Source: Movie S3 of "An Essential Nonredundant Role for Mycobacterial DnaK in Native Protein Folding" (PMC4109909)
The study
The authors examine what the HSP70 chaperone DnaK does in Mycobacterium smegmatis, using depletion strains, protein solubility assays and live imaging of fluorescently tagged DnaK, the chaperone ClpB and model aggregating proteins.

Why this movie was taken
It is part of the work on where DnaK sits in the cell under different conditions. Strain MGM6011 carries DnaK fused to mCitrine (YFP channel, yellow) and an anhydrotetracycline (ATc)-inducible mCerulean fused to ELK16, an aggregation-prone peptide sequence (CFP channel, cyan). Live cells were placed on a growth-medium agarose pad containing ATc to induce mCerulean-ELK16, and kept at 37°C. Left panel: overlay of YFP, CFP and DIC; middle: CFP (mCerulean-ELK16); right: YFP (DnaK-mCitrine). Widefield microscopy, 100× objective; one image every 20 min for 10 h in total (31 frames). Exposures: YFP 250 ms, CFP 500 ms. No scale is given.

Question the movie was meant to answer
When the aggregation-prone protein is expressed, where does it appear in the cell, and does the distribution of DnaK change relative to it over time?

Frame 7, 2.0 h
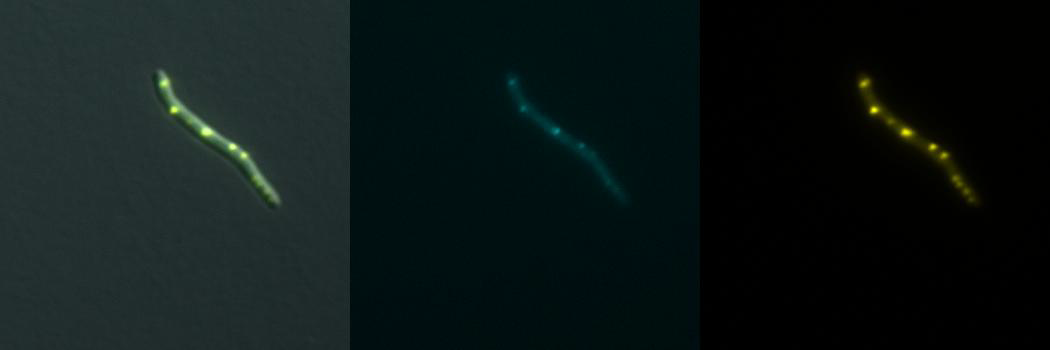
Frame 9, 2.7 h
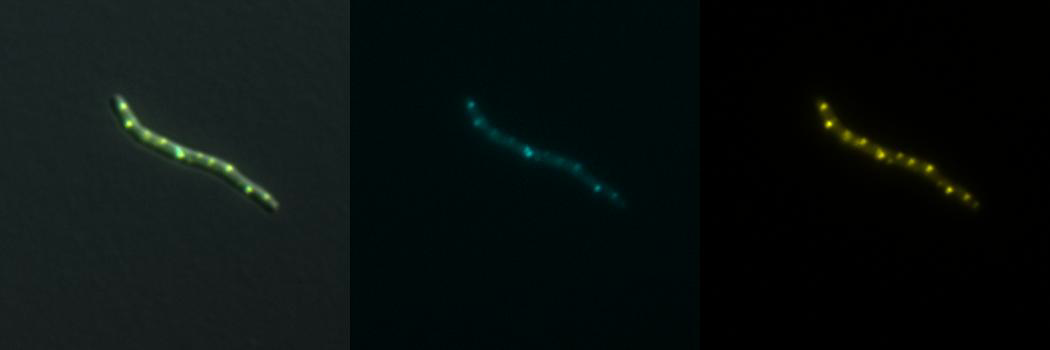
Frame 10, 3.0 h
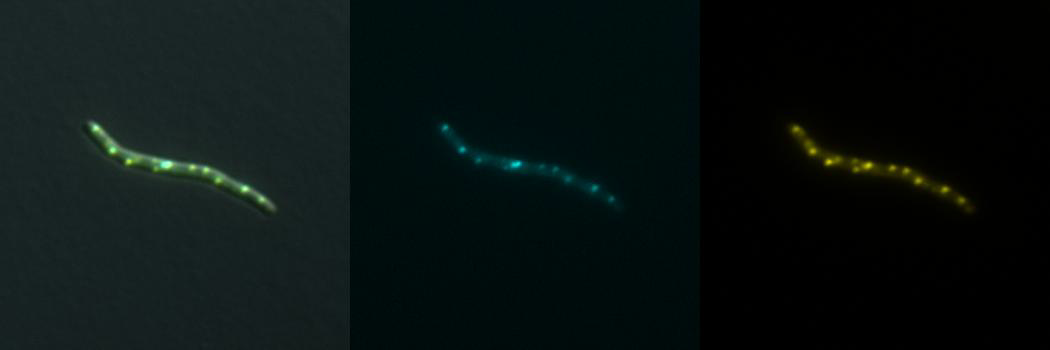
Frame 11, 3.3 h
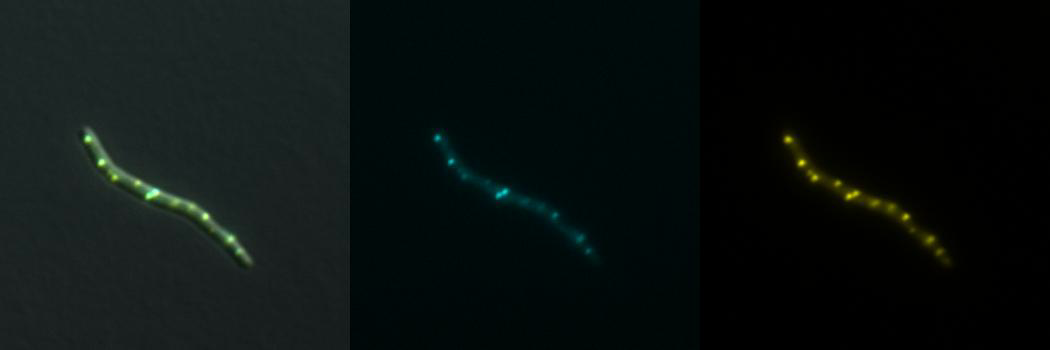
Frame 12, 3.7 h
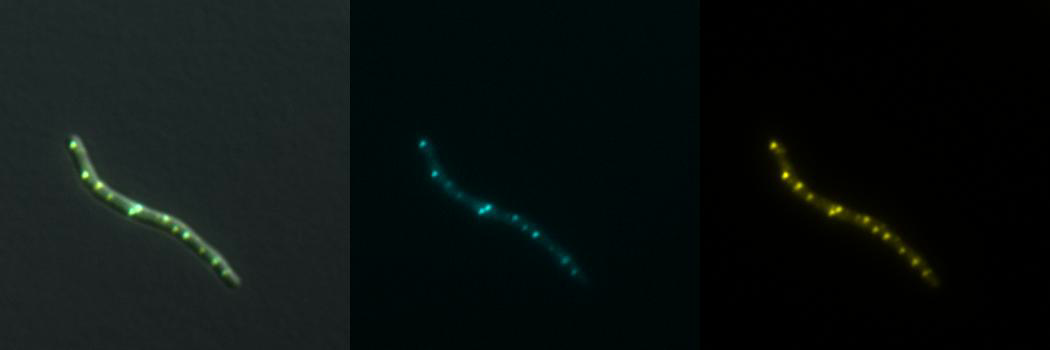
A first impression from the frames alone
The half that aggregates ELK16 first ends up as the lightly burdened daughter. Seen: at 2.0 h most distinct ELK16 foci lie between the nearer pole and mid-cell, while the outer part of the other half is almost clear. By 6.3-7.7 h this is reversed: the late half carries three large, bright deposits, while foci in the early half stay small or look weaker than at 3-4 h. Inheritance of existing aggregates alone does not give this reversal; the two halves must also differ in later accumulation, coalescence or clearance. Inference: after the cytoplasm is partitioned, daughters may differ in ELK16 synthesis, in disaggregation capacity, or in whether many DnaK-bound foci stay dispersed or collapse into a few seeds. Caution: large deposits saturate, and focus differs along the rod.

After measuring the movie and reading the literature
Brightest mid-cell aggregate went mainly to burdened daughter
In one division of one mycobacterial rod, one daughter ended with at least twice as much visible aggregating protein as its sister, but whether that daughter's half really started behind depends almost wholly on which half is given the brightest early clump, which sat beside the division site.

This concerns one division of one rod; no other opened movie carries ELK16, and no septum marker, raw unsaturated data or soluble reporter is available. Cause is therefore inferred throughout.

The first reader saw a reversal: the half that formed ELK16 foci first became the lightly loaded daughter. The final inequality is real. In 9 of 9 frames (23-31) the lower daughter holds more than 1.5 times its sister's CFP, on average 2.1 times, with near-equal DnaK-mCitrine. Its deposits saturate, so this is a minimum.

The opening half of the reversal is not robust. At 2.0 h the brightest focus is at mid-cell (peak 112 against 66-75), and total CFP on either side of it is equal (39,322 and 39,218). With that focus left out, the upper half leads clearly at frame 7 only (0.71-0.86) and the next five frames give 0.84-1.06. With a boundary at half-length, which leaves the deposit in the upper half, the upper half leads about twofold through frame 13; with a boundary on its other side, the lower half leads from the start.

The deposit stays at 0.43-0.46 of cell length, becomes a doublet, and ends mainly as the lower daughter's new-pole deposit. Credited to that daughter, the burdened lineage leads from the first focal frame (1.4-1.5); shared equally, it trails slightly at frame 7 and draws level by frame 12. Saturation and overlap prevent tracing the smaller member.

Inheritance is not everything, as the first reader said. Without mid-cell, lower-half foci gain 2.9-fold between frames 12 and 19 against 1.4-fold above. This begins before the new tip is visible at frame 18. Meanwhile the early half's total more than doubles by frame 24, so it is not simply clearing ELK16. Seeds acting as sinks is my preferred inference.

Two measurements go against that as the full account. After separation the lower daughter still gains faster (8,500 against 2,700 per frame, frames 23-26), and its CFP haze relative to its sister rises from about 0.79 to 1.03 while YFP haze does not. Focus, sampling and glare could contribute, but modestly greater synthesis is not excluded.

The paper uses this movie for DnaK relocalisation and shows unequal retention of pre-formed aggregates in Figure 7; the passages read do not compare these sisters. Table S2 confirms the ELK16 plasmid. The closest mechanism, random seeding with growth of large aggregates and unequal sisters, is established in fission yeast, with capture by existing aggregates in E. coli. What remains is one mycobacterial example, with a reversal largely created by where the septal deposit is counted.

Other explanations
1. Daughter-specific synthesis after partition (about 20%). For: faster post-separation gain and the relative haze rise from about 0.79 to 1.03. Against: absolute haze is about equal, total DnaK is equal, and divergence begins by frame 14. Needed and unavailable: soluble reporter from the same promoter.
2. Better disaggregation or clearance in the early half (about 12%). For: its pole focus weakens from about 145 to 93-97; its total falls about 3,000 per frame in frames 26-31. Against: the lower daughter falls too (about 4,000 per frame), the second early focus persists, and the paper calls ELK16 aggregates very stable. Bleaching not measured.
3. Display, focus or segmentation artefact (about 8% for the end state). For: saturation, focus changes, overlapping cells. Against: 9 of 9 frames with near-equal YFP; saturation would hide excess in the lower daughter. For the early lead of the upper half, boundary choice is the main cause (about 70%).
4. Pole age: cannot be tested; starting pole identity is unknown and the arms lengthen similarly (88 to 152 and 110 to 178 px).
5. Simple dilution of early foci: not sufficient, because both arms grow alike and the total in that half rises.

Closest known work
NEAREST: PMC4061010 (opened in passages; fission yeast). Same: random nucleation in two compartments, fusion, preferential growth of large aggregates, one sister receiving the large one. Different: eukaryote, Hsp104-marked endogenous aggregates, many lineages. What is left as new is only a single mycobacterial example during continuing expression, with a septal deposit.
PMC4109909 (opened; source): same organism and tag, unequal retention of pre-formed aggregates; no comparison of sisters under continuing induction.
PMC4123723 (opened in passages; E. coli): an existing aggregate captures newly added protein at slow addition, several form at fast addition. No sister accounting.
PMC3636022 (opened in passages; E. coli): aggregates at poles and mid-cell by diffusion and nucleoid exclusion. No reversal.
PMC10536567, PMC6792439, PMC11578582, PMC3438161: search openings only, not opened.
A mycobacterial ClpB study on unequal sequestration of oxidised proteins was recalled as a lead; searches in checks did not return it, so it is untested.

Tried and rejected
Counting foci by half: rejected, because the answer flips with the boundary (0.38 to 0.50 of length). Three baseline windows and three assignments of the mid-cell deposit: the frame 7 sign changes, the frame 19 excess does not; but with a plain boundary at 0.48-0.50 even frame 19 is 0.96-0.97, as that leaves the whole deposit in the upper half. Line segmentation of overlapping daughters: frames 20-22 not trusted. First haze test looked neutral; the stricter one shows a relative rise in the lower daughter, so the earlier claim of equal haze as evidence against synthesis was narrowed. Box intensity for the doublet's smaller member: inconclusive. Pole age: unknowable.

